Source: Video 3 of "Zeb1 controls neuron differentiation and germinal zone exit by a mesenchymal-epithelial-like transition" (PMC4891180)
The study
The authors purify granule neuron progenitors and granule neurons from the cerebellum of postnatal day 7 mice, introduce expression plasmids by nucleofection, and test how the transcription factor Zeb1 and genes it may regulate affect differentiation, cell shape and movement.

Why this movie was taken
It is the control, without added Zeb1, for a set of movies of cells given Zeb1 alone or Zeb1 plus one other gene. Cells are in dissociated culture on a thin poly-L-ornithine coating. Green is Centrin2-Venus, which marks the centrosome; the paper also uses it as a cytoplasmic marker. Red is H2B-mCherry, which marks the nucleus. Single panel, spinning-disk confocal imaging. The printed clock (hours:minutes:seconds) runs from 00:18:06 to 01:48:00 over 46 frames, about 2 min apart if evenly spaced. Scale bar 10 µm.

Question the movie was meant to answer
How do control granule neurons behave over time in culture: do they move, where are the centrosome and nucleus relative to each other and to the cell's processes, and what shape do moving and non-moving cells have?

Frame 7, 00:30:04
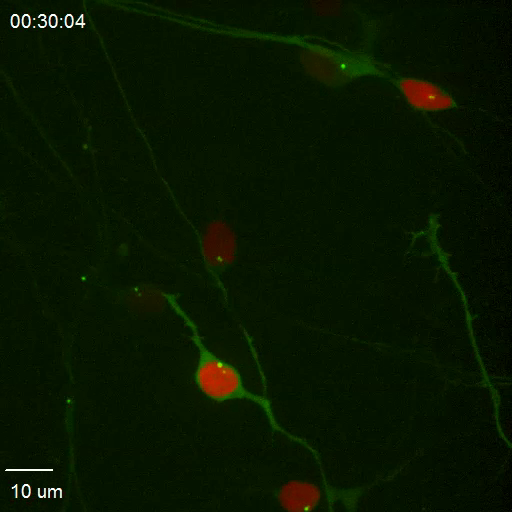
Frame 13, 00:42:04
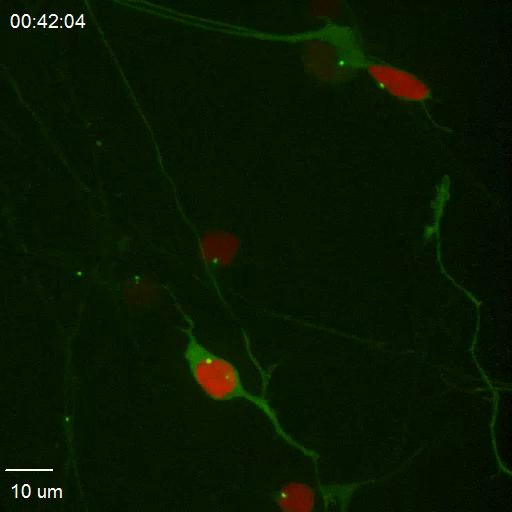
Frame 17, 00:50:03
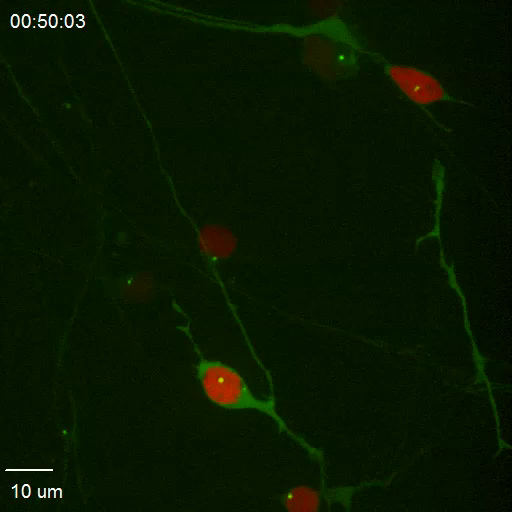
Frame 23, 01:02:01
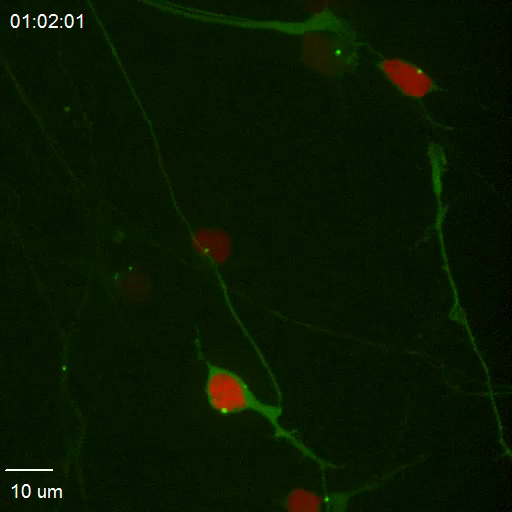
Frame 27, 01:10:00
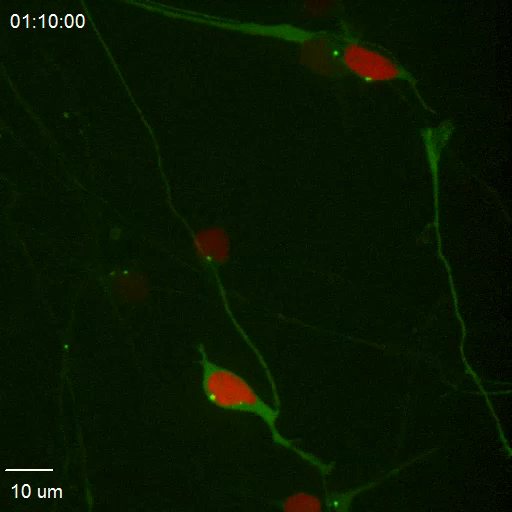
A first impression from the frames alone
The fainter Centrin2 spot sits on the future leading side long before the nucleus moves, while the brighter spot roams. Seen: from about 00:46 the fainter spot stays at the nuclear edge beside the thicker process, or near it, for roughly 25 min before the nucleus advances that way. In that time the brighter spot visits the rear pole and flank, up to about 8 µm away. The usual analysis would follow only the bright spot and conclude that the centrosome did not lead. Inference: if both spots are centrioles, they may do different jobs, one anchored on the leading side and one mobile. The fainter spot could then be a better predictor of direction.

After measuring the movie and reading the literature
Faint centrin spot sits ahead before one step
In one control neuron, before its only large step, a faint second centrosome-marker spot sat on the side the nucleus later moved toward for about half an hour while the bright spot wandered; what the faint spot is, and whether it predicts direction, is untested.

The tests that the proposed meaning needs could not be run: no centriole markers, no 3D stack, and only one nuclear step in one cell. What follows is seen in that cell and goes no wider.

Granule neurons are usually said to move the centrosome forward, then the nucleus. Here one control neuron carries two Centrin2-Venus spots. Along the axis of the later step, the faint spot drifts from 2.2 µm behind the nuclear centre (frame 2) to 4 µm ahead (frame 17), and is ahead in 17 of 17 frames from 16 to 32. The bright spot is ahead in 7 of those 17 and lies up to 8.1 µm from the faint one. The fast step, frames 29 to 35, carries the nucleus about 11.5 µm. By frame 33 the bright spot has passed the faint one, which ends at or behind the nuclear centre.

The idea that the faint spot predicts or anchors direction is unsupported. The 17 frames are autocorrelated samples of one event. In frames 2-10 the spot moved frontward while the nucleus crept 1.9 µm the other way. The cytoplasm swells ahead of the nucleus at frames 14-16, so whole-cell repolarisation is a comparable correlate, though the faint spot had already crossed to the front half by frame 8.

The identity of the spot is open. In frame 3 the bright spot has two equal lobes 0.9 µm apart, with the faint spot as a third focus. If those are the two centrioles, the faint spot is an extra Centrin2 body, my slight preference. Against this, the doublet is one frame, its summed intensity is 1.3-1.6 times that of its neighbours, as one moving spot could give, and the upper cell showed no resolved doublet in 16 sampled frames. The faint spot also persists like a centriole, so separated centrioles remain a close rival.

Five other movies gave no clear repeat. In Video 5 and one Video 6 cell a bright focus leads; in another Video 6 cell the faint focus appears at the rear, but the nucleus had nearly stopped. These were judged by eye.

The source paper does not mention second foci; Figures 2 and 7 plot none. The nearest paper opened, from the same laboratory, calls the Centrin2-labelled centriole the daughter and shows the mother and cilium leading. A lagging main centrosome is, by title and recall, the subject of Umeshima 2007, which could not be opened. What is left as new is a single-cell record that would need separate mother and daughter labels over many steps.

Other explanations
1) About 40%: two separated centrioles, mother and daughter. For: persistence, repeated meetings, one bright and one faint. Against: the three foci of frame 3; the intensity gap. The same laboratory treats the Centrin2 focus as the daughter and PACT/Arl13b as marking the mother, so the faint one might be the mother; untested.
2) About 5%, on top of either identity: the faint focus anchors or predicts the leading side. For: 17 of 17 frames, but these are autocorrelated samples of 1 event. Against: it drifted frontward in f2-10 while the nucleus crept about 1.9 µm the other way; it fell behind by the end of the step.
3) Whole-cell repolarisation as an equally good correlate: between f14 and f16 cytoplasm ahead rises 10.2 to 15.1 µm² and behind falls 15.1 to 9.8 µm². The faint spot was already +1 to +2.4 µm ahead in f8-14, before this swelling, while the rear was the larger side; that counts against the swelling being the earlier sign.
4) Noise, compression or bleed-through: about 3%; tracked in most frames and moves independently of red.
5) Identity swap at f15 or f30: unlikely because brightness stays distinct, not excluded at 2-min sampling.

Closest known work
Nearest opened: PMC4289176 (passages read; same laboratory). Same: in granule neurons the Centrin2-labelled (daughter) centriole is distinguished from the mother, and the mother and cilium move forward before the nucleus. Different: the passages read describe no second wandering Centrin2 focus and no separation of several µm. Left as new: only the single-cell record of a faint focus ahead and a bright one roaming.
PMC11310688 (passages read): nuclear rotation and back-and-forth motion by kinesin-1 and dynein in granule cells; a possible carrier, no centrin foci.
PMC5331215 (passages read): two-stroke motility with the same Centrin2-Venus/H2B-mCherry pair; no second focus in those passages.
PMC2000450, Umeshima 2007, 'Microtubule-based nuclear movement occurs independently of centrosome positioning in migrating neurons' (tried, not available; title from reference list): by title and recall, a lagging main centrosome is already known.
PMC6109097 (abstract opening only): GFP-centrin-2 doublets separate in mouse oocytes.

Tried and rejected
Noise or artefact: rejected by tracking. Simple two-centriole reading: weakened by frame 3, not excluded. Frame 3 as one spot caught twice: undecided (summed intensity 1.3-1.6 times its neighbours; saturation). Doublet in the upper cell: not resolved in 16 sampled frames. Repeats in Videos 1, 4, 5, 6, 7: none clear. Prediction of direction: needs many steps, and there is one. Nuclear rotation: not tested, 2D movie. Frames 40-44: foci too close to score apart.

